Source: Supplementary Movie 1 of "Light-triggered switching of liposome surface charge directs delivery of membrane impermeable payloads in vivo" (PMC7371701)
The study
The authors inject liposomes, made of the phospholipid DOPC and a light-sensitive (photocaged) cholesterylamine lipid called 4, into the blood of living, anaesthetised 2-day-old zebrafish embryos. The liposomes are designed to change surface charge from near neutral to positive under UV light (about 370 nm).

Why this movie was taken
To follow the liposomes live before and during UV. Grey signal is the fluorescent lipid DOPE-LR (1 mol%) in the liposome membrane; vessels have no separate marker mentioned. Single-plane two-photon imaging, stated field 200 x 200 µm, including the dorsal aorta (DA), posterior cardinal vein (PCV) and one intersegmental vessel extending dorsally from the PCV. Top: embryo given UV from 0:00 (lightning symbol; 95% duty cycle, off only during camera exposure). Bottom: labelled Control, probably without UV, but its text is cut off. Clock (min:s) runs from -05:00 to 15:00; acquired at 1 frame per second, though the file may show fewer distinct frames. Imaging began about 1 h after injection. No scale bar.

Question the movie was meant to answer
Where is the liposome signal before and during UV, does its distribution or movement change, and how does this compare with the control?

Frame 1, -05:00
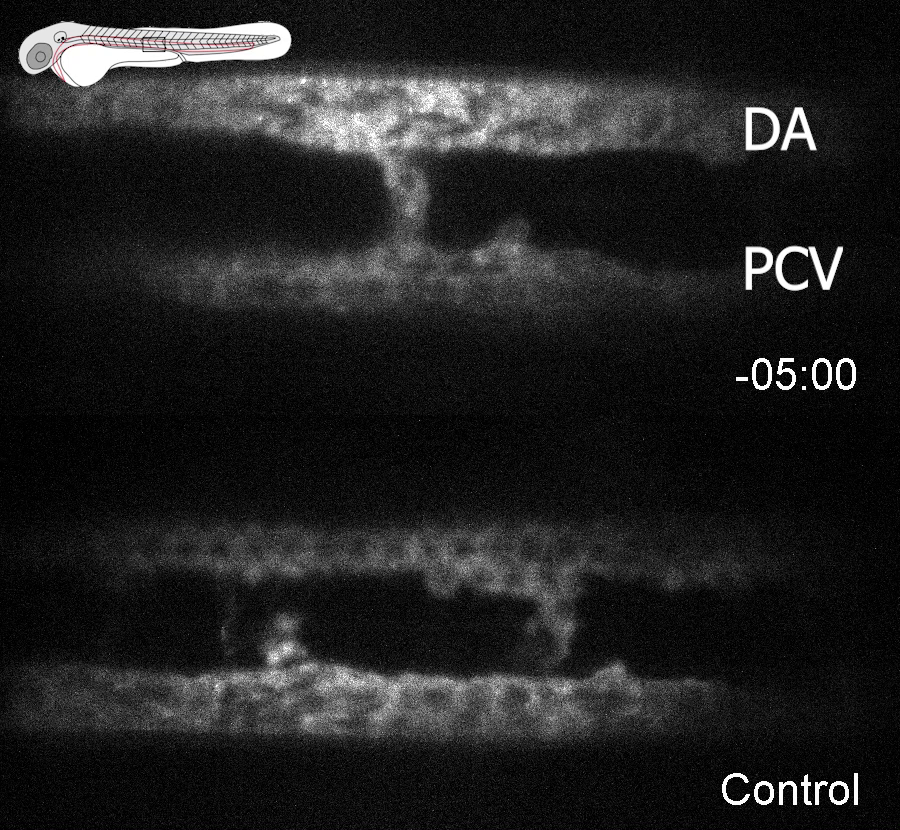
The trunk circulation of a 2-day-old zebrafish embryo carries blood tailward in the dorsal aorta and back toward the heart in the posterior cardinal vein. Intersegmental vessels run dorsally between the muscle blocks; the one here opens from the vein, so it is probably venous and drains into it. In other work such a vessel becomes venous when a sprout links it to the vein (PMC6294260). It will be called the connecting vessel, though a join with the aorta cannot be told from overlap. Each vessel is an endothelial tube lined by a negatively charged sugar coat, the glycocalyx. In other work, near-neutral liposomes often circulate freely, whereas positively charged ones bind this coat. The experiment tests whether uncaging lipid 4, which should expose positive charge, makes that switch inside a living embryo.

Five minutes before UV, about an hour after injection, most liposomes appear to be in the blood. In both embryos DOPE-LR fills the aorta, vein and connecting vessel, without a continuous bright line along the walls, and the tissue between them is dark, so there is no obvious leakage. Round dark spots recur about every 7.5 µm in both embryos; such even spacing points to the scanning, not to single blood cells, although irregular streaks may be blood cells displacing plasma. A brighter patch in a short branch above the control's vein could be local uptake or trapped plasma. A single frame cannot show flow.

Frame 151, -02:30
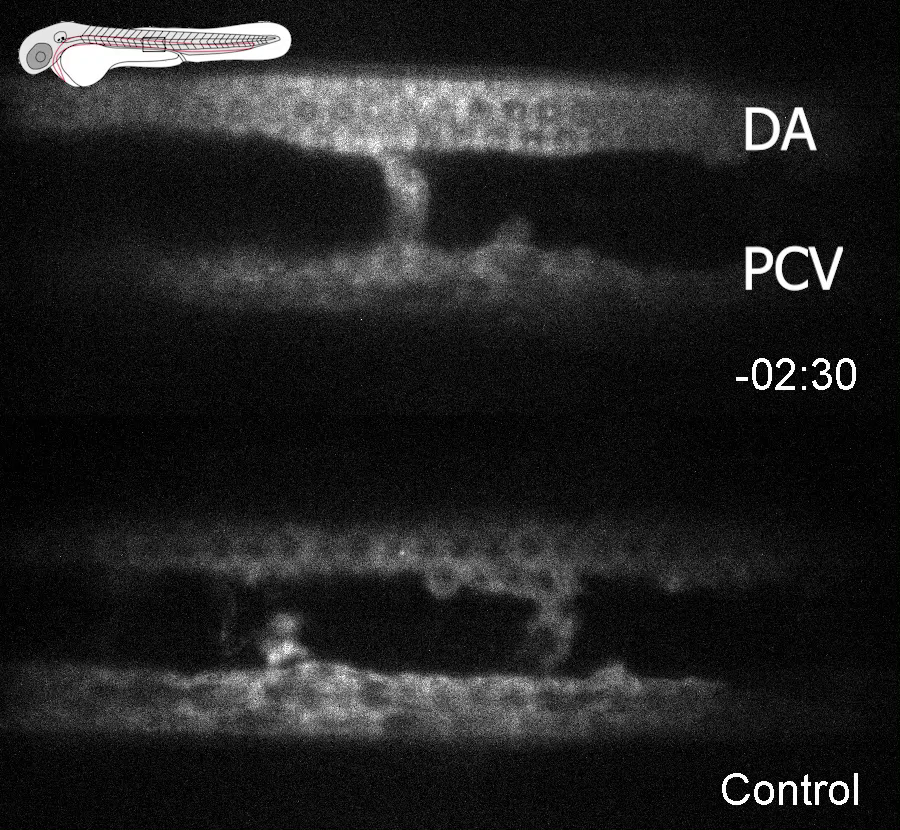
Before UV, the liposomes stay suspended in circulating plasma and the system is essentially at steady state. Over these two and a half minutes, DOPE-LR in the aorta and vein of both embryos stays within about 6% of its starting level. It forms no continuous line along the endothelium and does not build up between the vessels. This is what is expected if the caged lipid 4 gives the membrane little attraction for the vessel wall, though surface charge is not measured here.

The round dark spots keep the same places while blood should be passing, so they are a fixed imaging pattern and not individual erythrocytes. Over this pattern, irregular streaks are completely rearranged within three seconds, consistent with blood cells moving through, but the sampling is too sparse to show flow direction.

The bright patch above the control's vein keeps its place, which argues against a passing plasma packet. It brightens by about a tenth, mostly in its upper part, while a fine branch nearby dims. Slow local uptake, or a small shift in focal depth, could explain this; liposomes held in a poorly perfused branch remain possible too.

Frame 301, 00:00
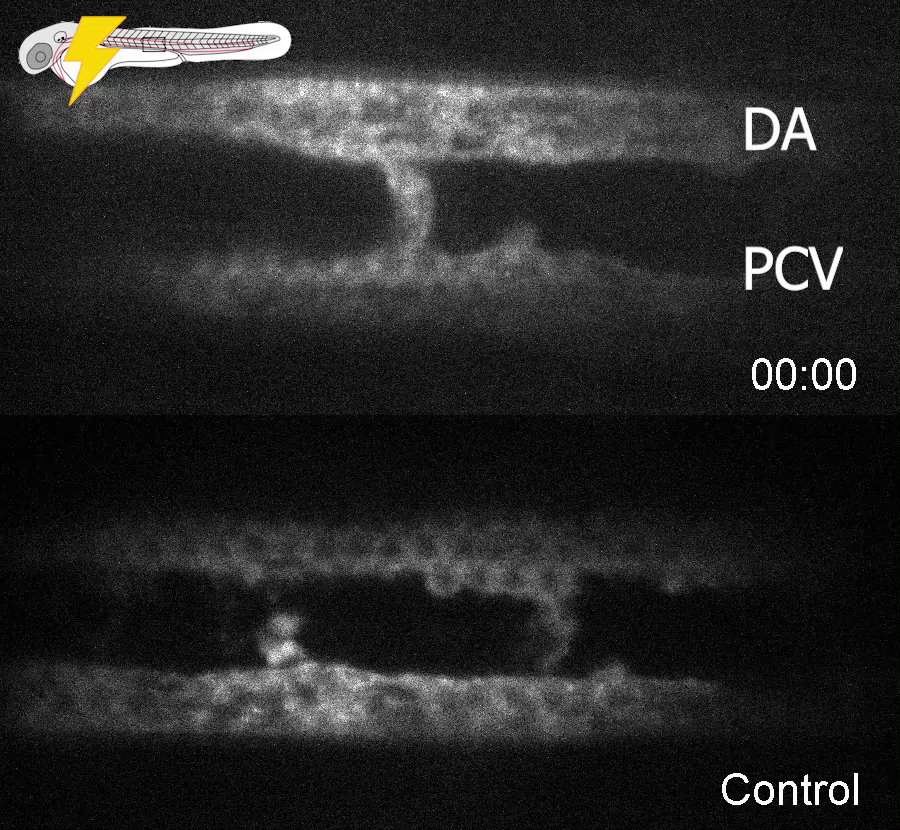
At the onset of UV, the liposomes are still travelling in plasma. DOPE-LR fills the aorta, vein and connecting vessel much as before, with no lasting line along the endothelium and no deposits between the vessels. Uncaging may have just begun, but any charge change has not yet visibly altered where the liposomes are. The faint haze across the whole UV field is probably stray UV or UV-excited autofluorescence, so it should not be read as liposomes leaking out.

Small bright specks appear briefly in the control's vein and in the other embryo's aorta before UV, then are gone. They are probably liposome clusters or labelled cells carried past, and they show that occasional bright particles do not require UV. In the connecting vessel, a cell-sized dark gap is present at several moments and absent at UV onset, consistent with a blood cell pausing there or several passing through. The control's bright patch stays fixed, so it still looks retained rather than circulating.

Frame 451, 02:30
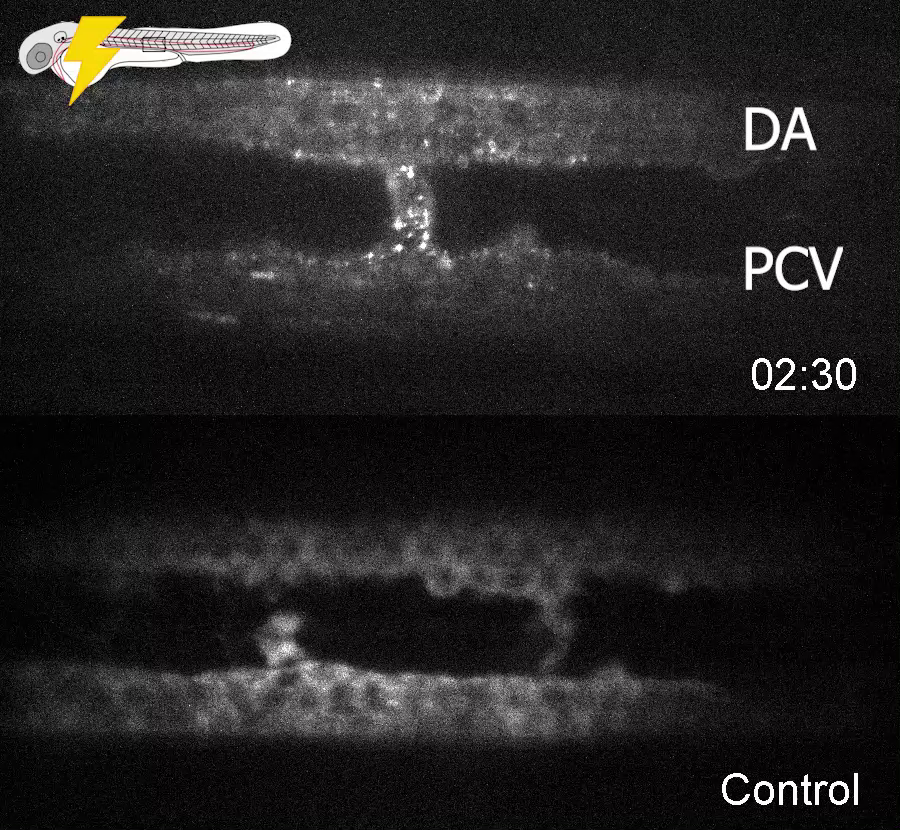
Under UV, the liposomes are leaving the freely circulating pool and attaching to the vessel lining. Within the first minute, DOPE-LR gathers into fixed puncta at the connecting vessel's venous end and in a short streak on the vein's ventral wall. From about 01:45 a row of fine beads also appears along the vein's dorsal wall, and others stay on the aorta's ventral wall. They hold their place between frames, unlike the passing specks seen before UV. The control forms no such lasting puncta.

This timing fits uncaging of lipid 4 and binding of the newly positive membranes to the negatively charged glycocalyx. Patchy binding, clustering in plasma before capture, or early endocytosis could each make puncta. Clustering is plausible because small bright streaks also begin to pass through the vein's lumen. The connecting vessel may collect most because its flow is slower and its wall closer, or because venous endothelium binds more.

Plasma signal falls by roughly two fifths in the UV embryo's aorta and vein after allowing for the UV haze, while the control's main vessels lose only a few percent. Capture probably accounts for part of this, though UV bleaching may contribute. The tissue between vessels shows no gain beyond the haze, so leakage is not evident.

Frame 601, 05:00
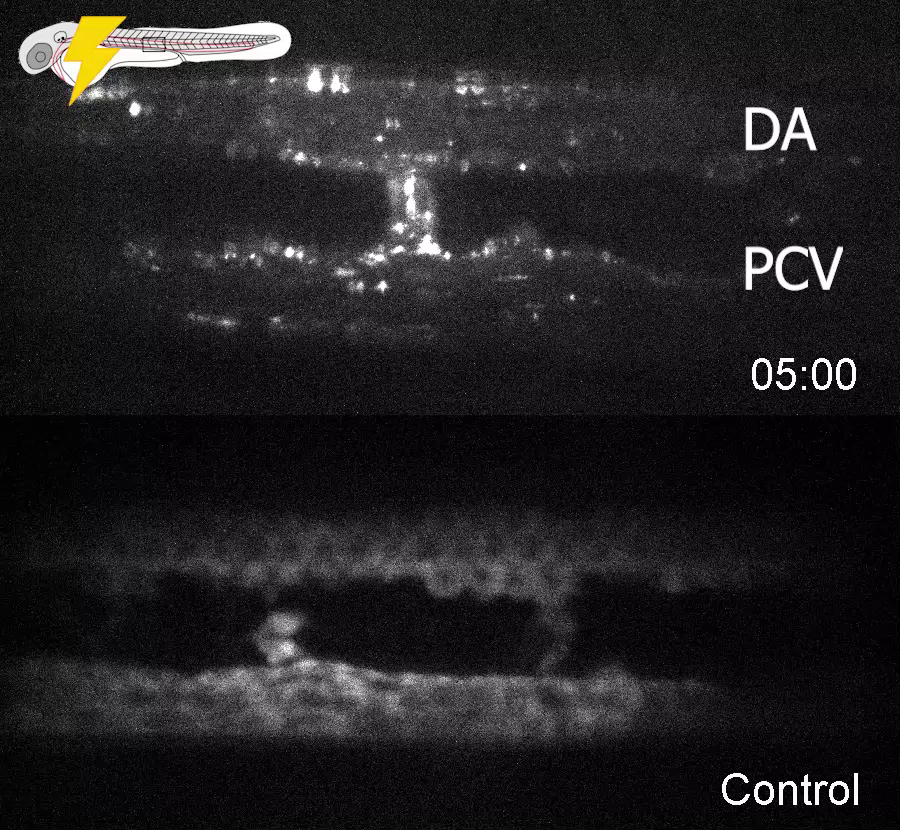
The liposomes continue to shift from plasma to vessel wall, and the vein's lining now carries much of the load. DOPE-LR puncta along the vein's dorsal wall brighten into a beaded row that stays in place, with a fainter row along its ventral wall. At the connecting vessel's venous end, separate puncta grow and partly merge, as expected if new liposomes keep adding to occupied sites or endothelial cells gather them into endosomes. This movie cannot separate surface binding from uptake.

The aorta behaves differently. Large bright clusters appear along its dorsal or ventral side and are soon gone, while only some smaller wall puncta persist. These are probably aggregates carried or rolling in blood, with scanning likely repeating moving ones, so clustering in plasma before capture gains support. Faster aortic flow may limit firm attachment.

Plasma signal in the UV embryo is now down by about 70% in both aorta and vein. The control's aorta and vein are almost unchanged, so capture probably contributes to the loss, though UV bleaching remains possible. The control's connecting vessel has dimmed by about a third since UV began, without beads; its aorta's ventral margin has brightened meanwhile, so a slow focal shift is the likelier cause.

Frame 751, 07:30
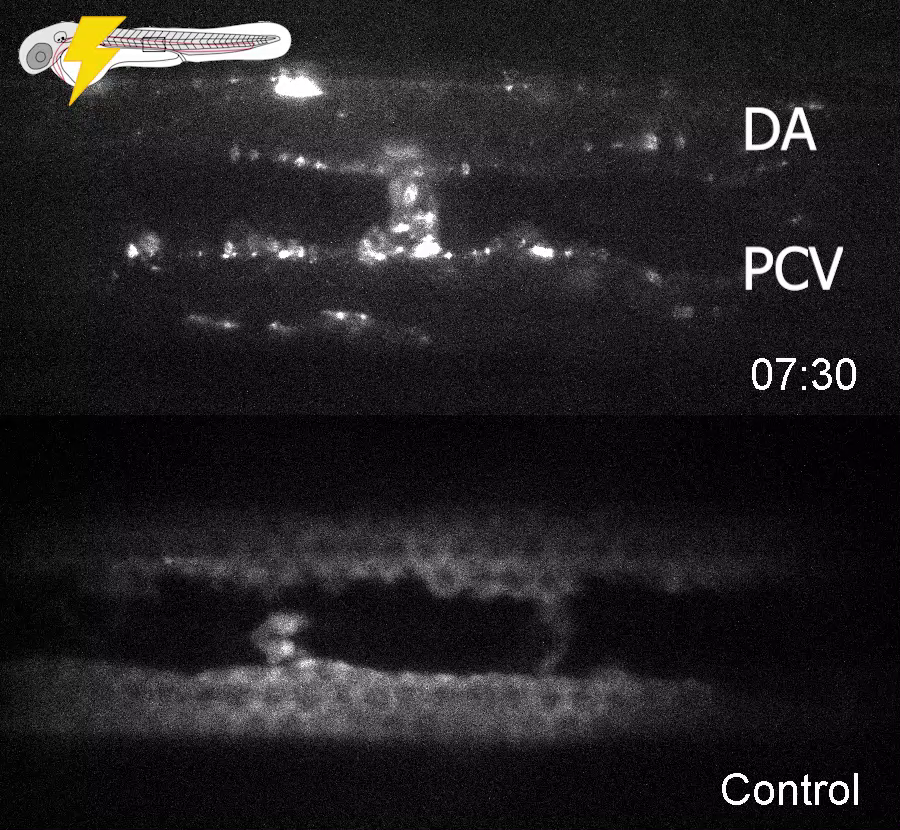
The vessel lining is now holding much of the visible liposome signal, and existing sites mostly grow while few new ones appear. Along the vein's dorsal wall and in the connecting vessel, most DOPE-LR puncta keep their places and many brighten. The vein's lumen has lost nearly all its diffuse signal and, from about 06:15, most of its small specks. Falling supply could therefore explain the scarcity of new sites, though filled binding sites or bleaching could contribute.

What still circulates increasingly appears as fewer, larger clusters, which can also be captured whole. On the vein's dorsal wall tailward of the connecting vessel, a large body at 05:51 is gone three seconds later, but another lodges on a small existing bead at 06:42 and is still there at 07:30. Brief contact and firm capture can thus happen at the same place, perhaps depending on how many contacts a cluster makes. Another lasting deposit starts growing at the headward end of the row soon after 05:00.

A rounded, cell-sized signal beside the connecting vessel's venous end at 07:30 could be a labelled blood cell, a macrophage or an aggregate.

The control's vein and aorta stay labelled, without beaded wall deposits.

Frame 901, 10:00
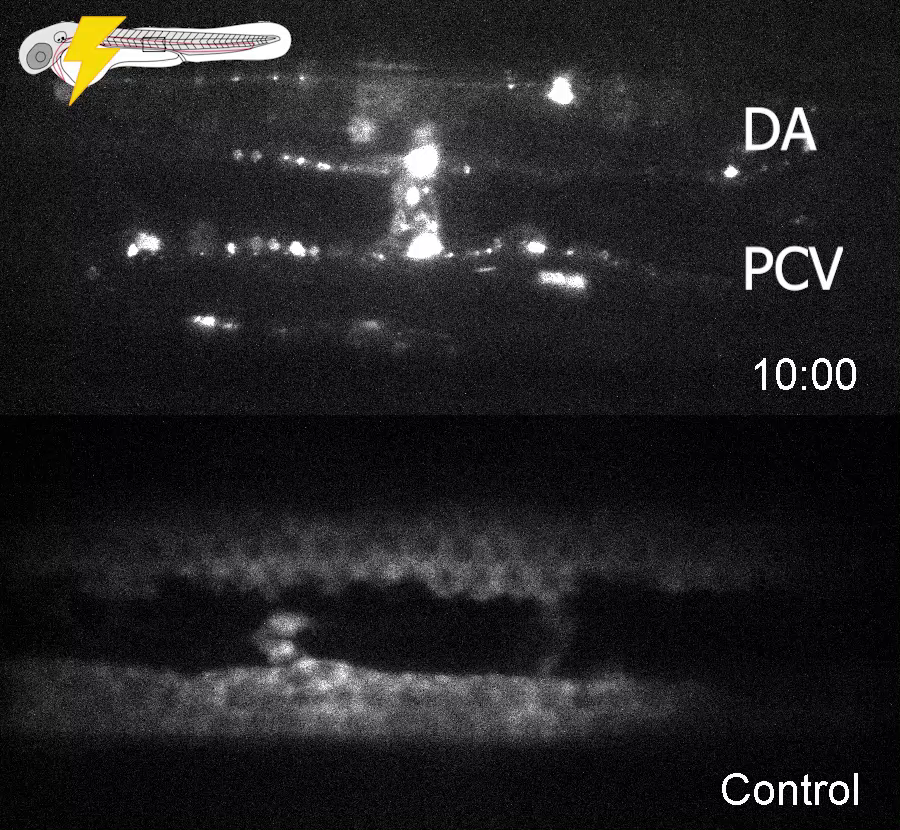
The vessel lining mainly retains and enlarges the liposome deposits it already holds, while larger aggregates still circulate and occasionally lodge. DOPE-LR puncta along the vein's dorsal wall and the aorta's ventral wall keep their positions, so binding is stable against flow or the liposomes have been internalised. The large deposit captured tailward of the connecting vessel at 06:42 is still in place. At about 08:30 a broad new deposit lodges on the vein's ventral wall below the connecting vessel and stays to 10:00, although a faint ventral spot nearby is lost. In the connecting vessel, a central punctum and the venous-end deposit become more compact, which would fit added aggregates or endosomal gathering.

Bright, cell-sized clusters reach the aorta and vein in bursts around 08:21, 09:09 and 10:00, and are much fewer in between. The newest lies over the connecting vessel's dorsal end, beside the aorta, too recent to call attached. These are probably circulating aggregates, though labelled blood cells are possible. The rounded signal beside the venous end at 07:30 stayed for almost half a minute and had faded by 07:54, which argues against a settled macrophage but not against a pausing cell.

The control's aorta and vein remain labelled without beaded walls.

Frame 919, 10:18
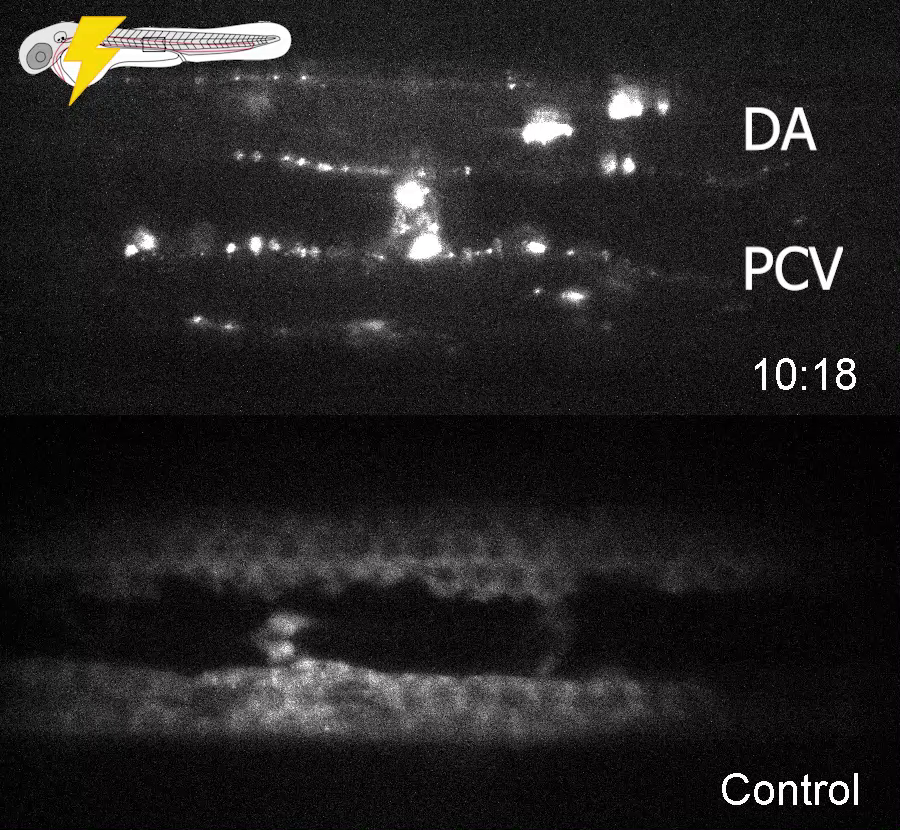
Most liposomes on the vessel lining are stably held, while large clusters keep circulating and only occasionally attach. The beaded DOPE-LR rows on the vein's dorsal wall and the aorta's ventral wall largely keep their positions throughout these 18 seconds. The large cluster over the connecting vessel's dorsal end was gone by 10:03, so it had not attached firmly.

One deposit headward of the connecting vessel does move. It is on the vein's dorsal wall at 10:00; at 10:06 a similar body lies about 6 µm farther headward, and at 10:09 about 9 µm, where it then stays to 10:18. This is probably one aggregate that detached, rolled along the wall in the usual direction of venous flow and stuck again, as expected of weak, renewable contacts.

Large clusters are scarce in both main vessels at 10:06, then arrive in another burst from 10:09. Evenly spaced copies in the aorta are probably the same moving clusters scanned repeatedly. Another bright body touches the vein's dorsal wall at 10:12 and has left by 10:15. Aggregates recirculating, or shed from walls, could supply such bursts.

The upper punctum in the connecting vessel swells at 10:06, shrinks back, then swells again at 10:18, which clusters pausing over an existing deposit would explain. The control's plasma remains labelled, without beaded walls.

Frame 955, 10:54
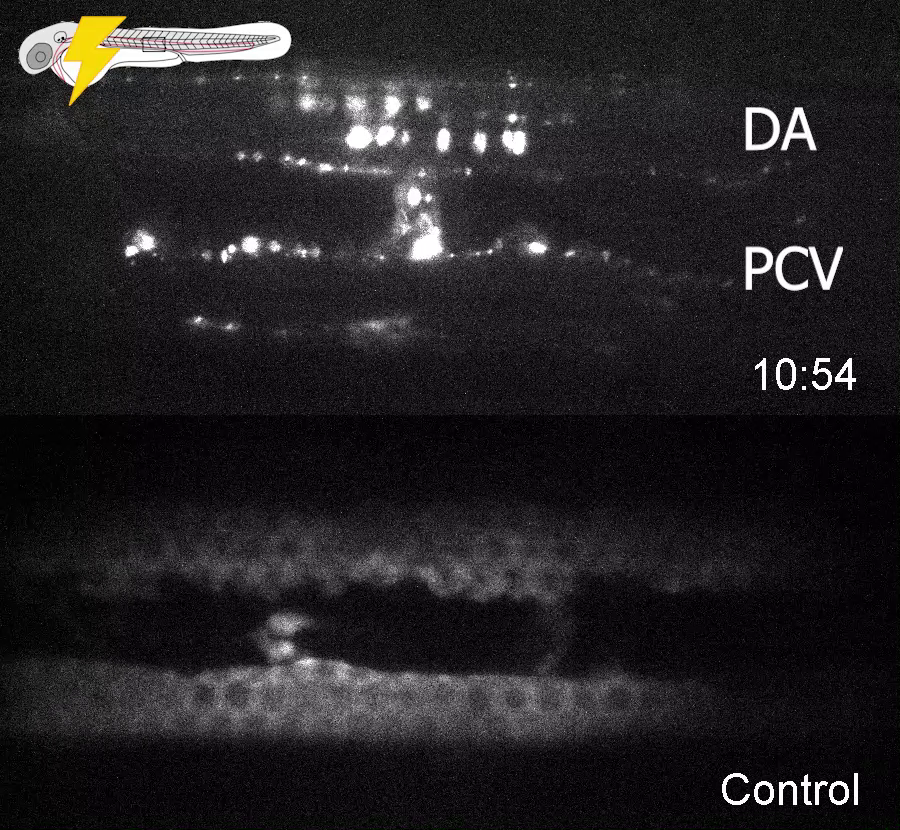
The vessel lining continues to hold its captured liposomes, and most large clusters pass through without attaching. The upper punctum in the connecting vessel is compact again by 10:24 and stays so through 10:54, so its enlargement at 10:18 was a brief visit, not capture. The venous-end deposit and the fainter DOPE-LR network along that vessel's walls persist, consistent with firm binding or endothelial uptake. One exception to the passing clusters is the body that lodged on the vein's dorsal wall at 10:09. It grows larger at about 10:35 and is still there at 10:54, so a deposit can recruit further aggregates while it stays put.

Large clusters are sparse at 10:24, appear intermittently from 10:30, and fill part of the aorta at 10:54, where even spacing again suggests repeated scanning of the same moving bodies. Bright bodies on or near the vein's dorsal wall at 10:30 and 10:48 are each gone six seconds later. Aggregates may make too few contacts to resist flow, or most of their uncaged lipid may already be engaged in liposome-to-liposome contacts; neither is tested here.

The control's aorta and vein stay labelled, without beaded walls.

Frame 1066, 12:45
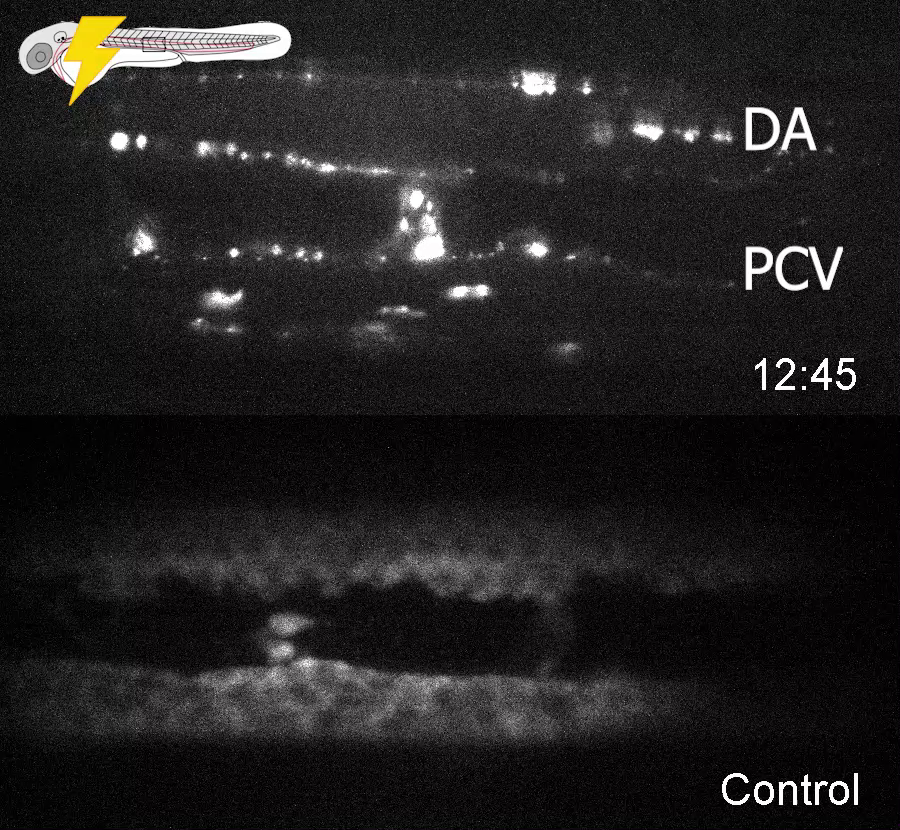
The vessel lining keeps most of its captured liposomes and slowly consolidates them, while clusters continue to circulate. The beaded DOPE-LR rows on the aorta's ventral wall and vein's dorsal wall hold position. In the connecting vessel, patches between the upper punctum and venous-end deposit become brighter and more distinct by 12:45, which would fit added liposomes or gathering into endosomes.

Retention is not permanent everywhere: a large deposit on the vein's dorsal wall is still present at 11:12 but lost by 11:51, while smaller neighbours remain. Flow may detach larger, loosely anchored aggregates more easily.

Circulating clusters are almost absent at 12:09, then return, including an elongated body below the venous end at 12:27 that has left by 12:45. Dim, rounded bodies in the aorta at 12:27 could be liposome-coated blood cells or out-of-focus aggregates. Bright bodies beside the aortic walls at 12:45 are too recent to call attached.

The control's plasma stays labelled, with no beaded walls.

